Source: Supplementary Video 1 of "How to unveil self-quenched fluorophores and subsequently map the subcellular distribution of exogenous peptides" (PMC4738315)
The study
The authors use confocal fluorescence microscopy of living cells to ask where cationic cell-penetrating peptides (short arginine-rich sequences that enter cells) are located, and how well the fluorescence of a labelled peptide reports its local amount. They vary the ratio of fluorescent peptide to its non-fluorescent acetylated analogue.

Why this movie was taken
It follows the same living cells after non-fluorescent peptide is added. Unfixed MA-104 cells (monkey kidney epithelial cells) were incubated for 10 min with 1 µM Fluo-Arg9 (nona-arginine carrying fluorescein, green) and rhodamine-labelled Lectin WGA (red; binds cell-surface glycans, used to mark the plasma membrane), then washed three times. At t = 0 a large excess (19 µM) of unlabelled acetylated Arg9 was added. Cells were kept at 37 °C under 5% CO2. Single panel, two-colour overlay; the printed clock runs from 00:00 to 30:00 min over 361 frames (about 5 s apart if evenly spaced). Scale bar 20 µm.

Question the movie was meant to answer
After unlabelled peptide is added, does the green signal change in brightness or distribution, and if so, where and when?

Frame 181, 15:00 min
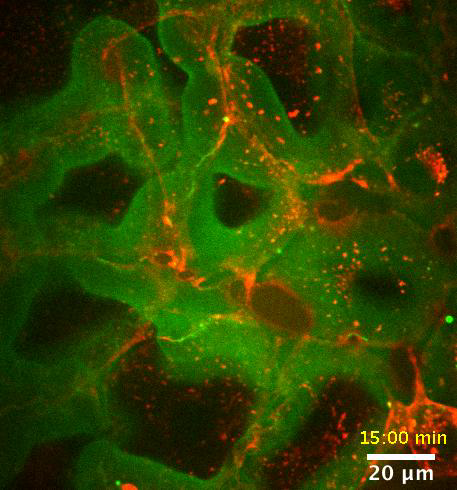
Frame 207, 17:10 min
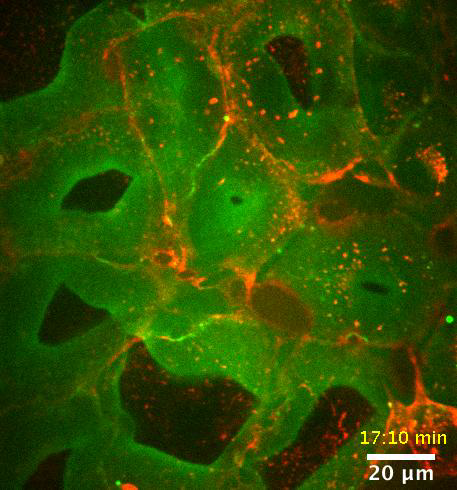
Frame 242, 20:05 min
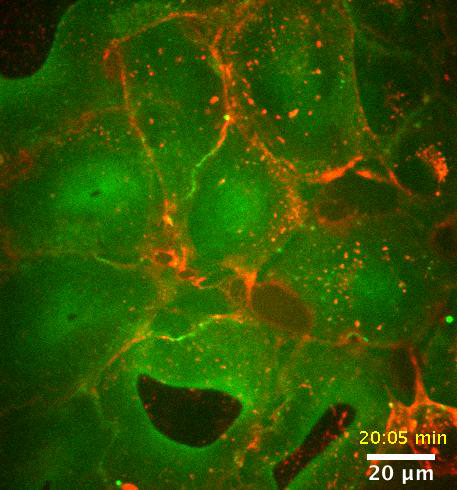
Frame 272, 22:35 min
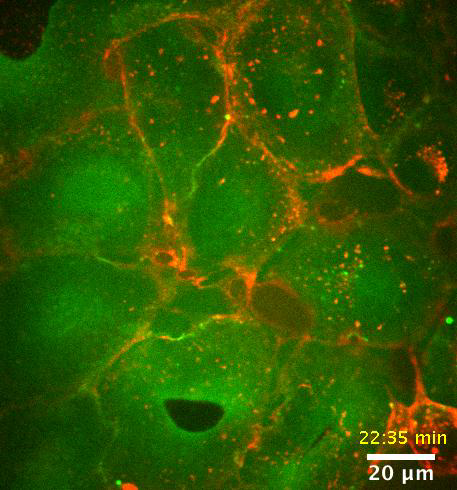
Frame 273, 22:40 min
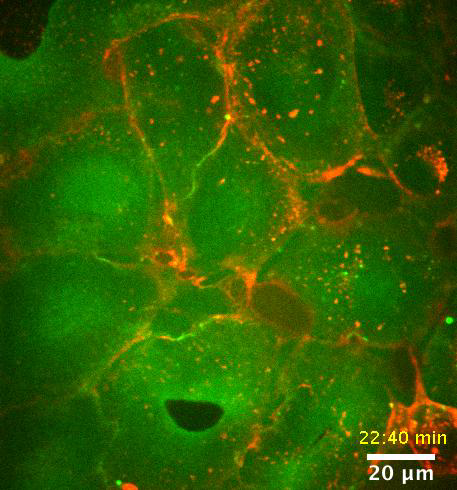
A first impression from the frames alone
Fluo-Arg9 piles up at moving fronts and where they meet, then disperses, like displacement chromatography beneath cells. The frames show a brighter rim on advancing lobes, a transient band where the two upper lobes meet, and a compact glow at several closing points that later flattens, while some areas behind the front dim. Static dequenching of immobile label should leave each area bright after the front passes; it does not readily give a travelling excess focused at convergence points. In displacement chromatography a competitor releases bound solute, which accumulates ahead of the competitor front. Inference: acetylated Arg9 enters the cleft from junctions, frees Fluo-Arg9 and sweeps part of it inward, while the lasting gain is dequenching. The fluorescence rise would then have two components with different meanings for quantification.

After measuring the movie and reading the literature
Added peptide seems to push bound peptide along
In one field of kidney cells, adding unlabelled peptide made the fluorescent peptide's glow advance as bright-edged fronts into dark patches and flare at all five places where those patches closed; the flare then widened at four of the five, which suggests, but does not prove, that the newcomer pushes already bound peptide ahead of it.

What cannot be settled comes first. The movie gives brightness, not amount, and this label is quenched when crowded. The test that would best show transport, a constant total while the glow spreads, was too insensitive at 60 s and failed by 180 s at four of five closing points. The mechanism is therefore inferred.

Arginine-rich peptides stick tightly to cell surfaces. The authors cite this movie as quenched label lighting up when unlabelled peptide is added. The pixels show more than lighting up. Before the change the green layer has nearly empty gaps. From about frame 140 bright-edged fronts close them. The red surface marker is steady, saturation is rare, and stage drift was corrected, which argues against focus or display artefacts.

Five closing points could be followed, and all five overshoot: green peaks at 113 to 190 and ends at 71 to 114. Rims brighten as the gap shrinks in four of five. Where fronts converge, the overshoot is higher than at straight stretches reached at the same time in 18 of 19 comparisons across seven patches; adjusted for arrival time, the link holds in five patches and fails in two. After closure the glow widens in four of five and narrows slightly in the fifth. Diffusion describes two of four tested sites better than fading in place, and fading describes the other two better.

The first reader's observation is confirmed. Its explanation, displacement beneath the cells, is partly supported. A competitor that pushes bound label ahead of it explains the rim, the flare where fronts meet and the widening. Label that is fixed and merely unquenched explains these poorly. A local rise followed by local loss remains a serious rival, because signal does disappear later. Total green also more than doubles, so dequenching or outside supply must act too. The text says labelled peptide was still in the medium while the caption says it was washed away; fresh label could feed the fronts.

None of the paper's six figures shows this time course, and the text I read mentions no fronts. Displacement is well known in ion columns, and a competitor is known to push labelled antibody deeper into tumours. What is left as new is seeing such fronts and flares for a cell-penetrating peptide on living cells, in one field of one movie. Lifetime imaging, a non-quenching second label, depth stacks, a strictly label-free medium and a dose series would decide.

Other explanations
Percentages are my judgement.
(a) Dequenching of immobile label alone (the paper's reading), about 5%. For: 20-100-fold quenching in vesicles could hide label in dark patches; the lasting gain fits. Against: label would have to be hidden at all five places where fronts happen to meet; transient overshoot and widening are unexplained.
(b) Local dequenching followed by local loss of label (wash-off, uptake), about 17%. For: gives a bright rim then dimming without transport; in-place decay fits 2 of 4 tested sites better; signal is lost by 180 s at 4 of 5 closures. Against: the same kinetics everywhere would not give higher peaks at convergence (16 of 19 windows) or widening (4 of 5).
(c) Fresh Fluo-Arg9 arriving with Ac-Arg9, about 12% as main cause. For: the text says Ac-Arg9 was added 'to the incubation medium containing 1 uM' labelled peptide; field green more than doubles. Against: the caption says three washes; a fixed-ratio mixture does not overshoot unless the labelled peptide is pushed ahead, which is still displacement.
(d) Focus or cleft thickness, about 4%. For: no z data; the red lectin cannot report cleft height. Against: steady red; five closures at different times.
(e) Bleaching, gain, saturation, sharpening, about 2%. Against: field green still rises while early closures fade; glows are several um wide; few saturated pixels.

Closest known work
Nearest, PMC9090802 (opened): modelling and prior tumour work in which unlabelled carrier antibody competes for sites and pushes labelled drug conjugate deeper. Same: competitor-driven inward shift. Different: co-dosed, tissue scale, no travelling rim or convergence flare in the passages read.
PMC6388295 (opened): zeolite column in which a stronger-binding ion makes a weaker one overshoot its inlet level up to 2.3 times. Same principle; no cells, no imaging.
PMC6579771 (opened): labelled lactoferrin displaced by fucose in a microchannel, read as loss of surface signal; no pile-up in the passages read.
PMC4821244, PMC3398970 (opened): FGF diffusion and competition in pericellular heparan sulfate; competitor given with the label; no displacement front in the passages read.
PMC8895951 (search snippet only): competitive inhibitor bypasses a binding-site barrier.
PMC4738315 (source, opened): the same movie, read as dequenching.
Left as new: direct live images, in one field, of bright-edged fronts and convergence flares of a cell-penetrating peptide after competitor is added. Ten searches of open literature found no earlier case; that is a limited search.

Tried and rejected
Conservation of summed green, used in my first draft as the main evidence, is withdrawn: the sum within 14 um is too insensitive, and sham scatter exceeds the inner loss at 3 of 5 closures at 60 s. 'Every window, every patch' for the geometry effect is narrowed to 5 of 7 patches after arrival adjustment. Gaussian fits to the glow ran to their bounds at the left closure and the lower centre was misplaced, corrected in a check. Hole tracking picked the wrong object late in several holes; only frames with a shrinking hole are quoted. First oval measurement misplaced, repeated; it follows the field and is not a clean medium reference. Front-aligned averages over all pixels hide the overshoot in late windows. Edge width in a check jumped between edges; replaced in a check. Dark interiors rise from about 8 to 41 before front arrival (frames 141-261): haze or free dye, unresolved.

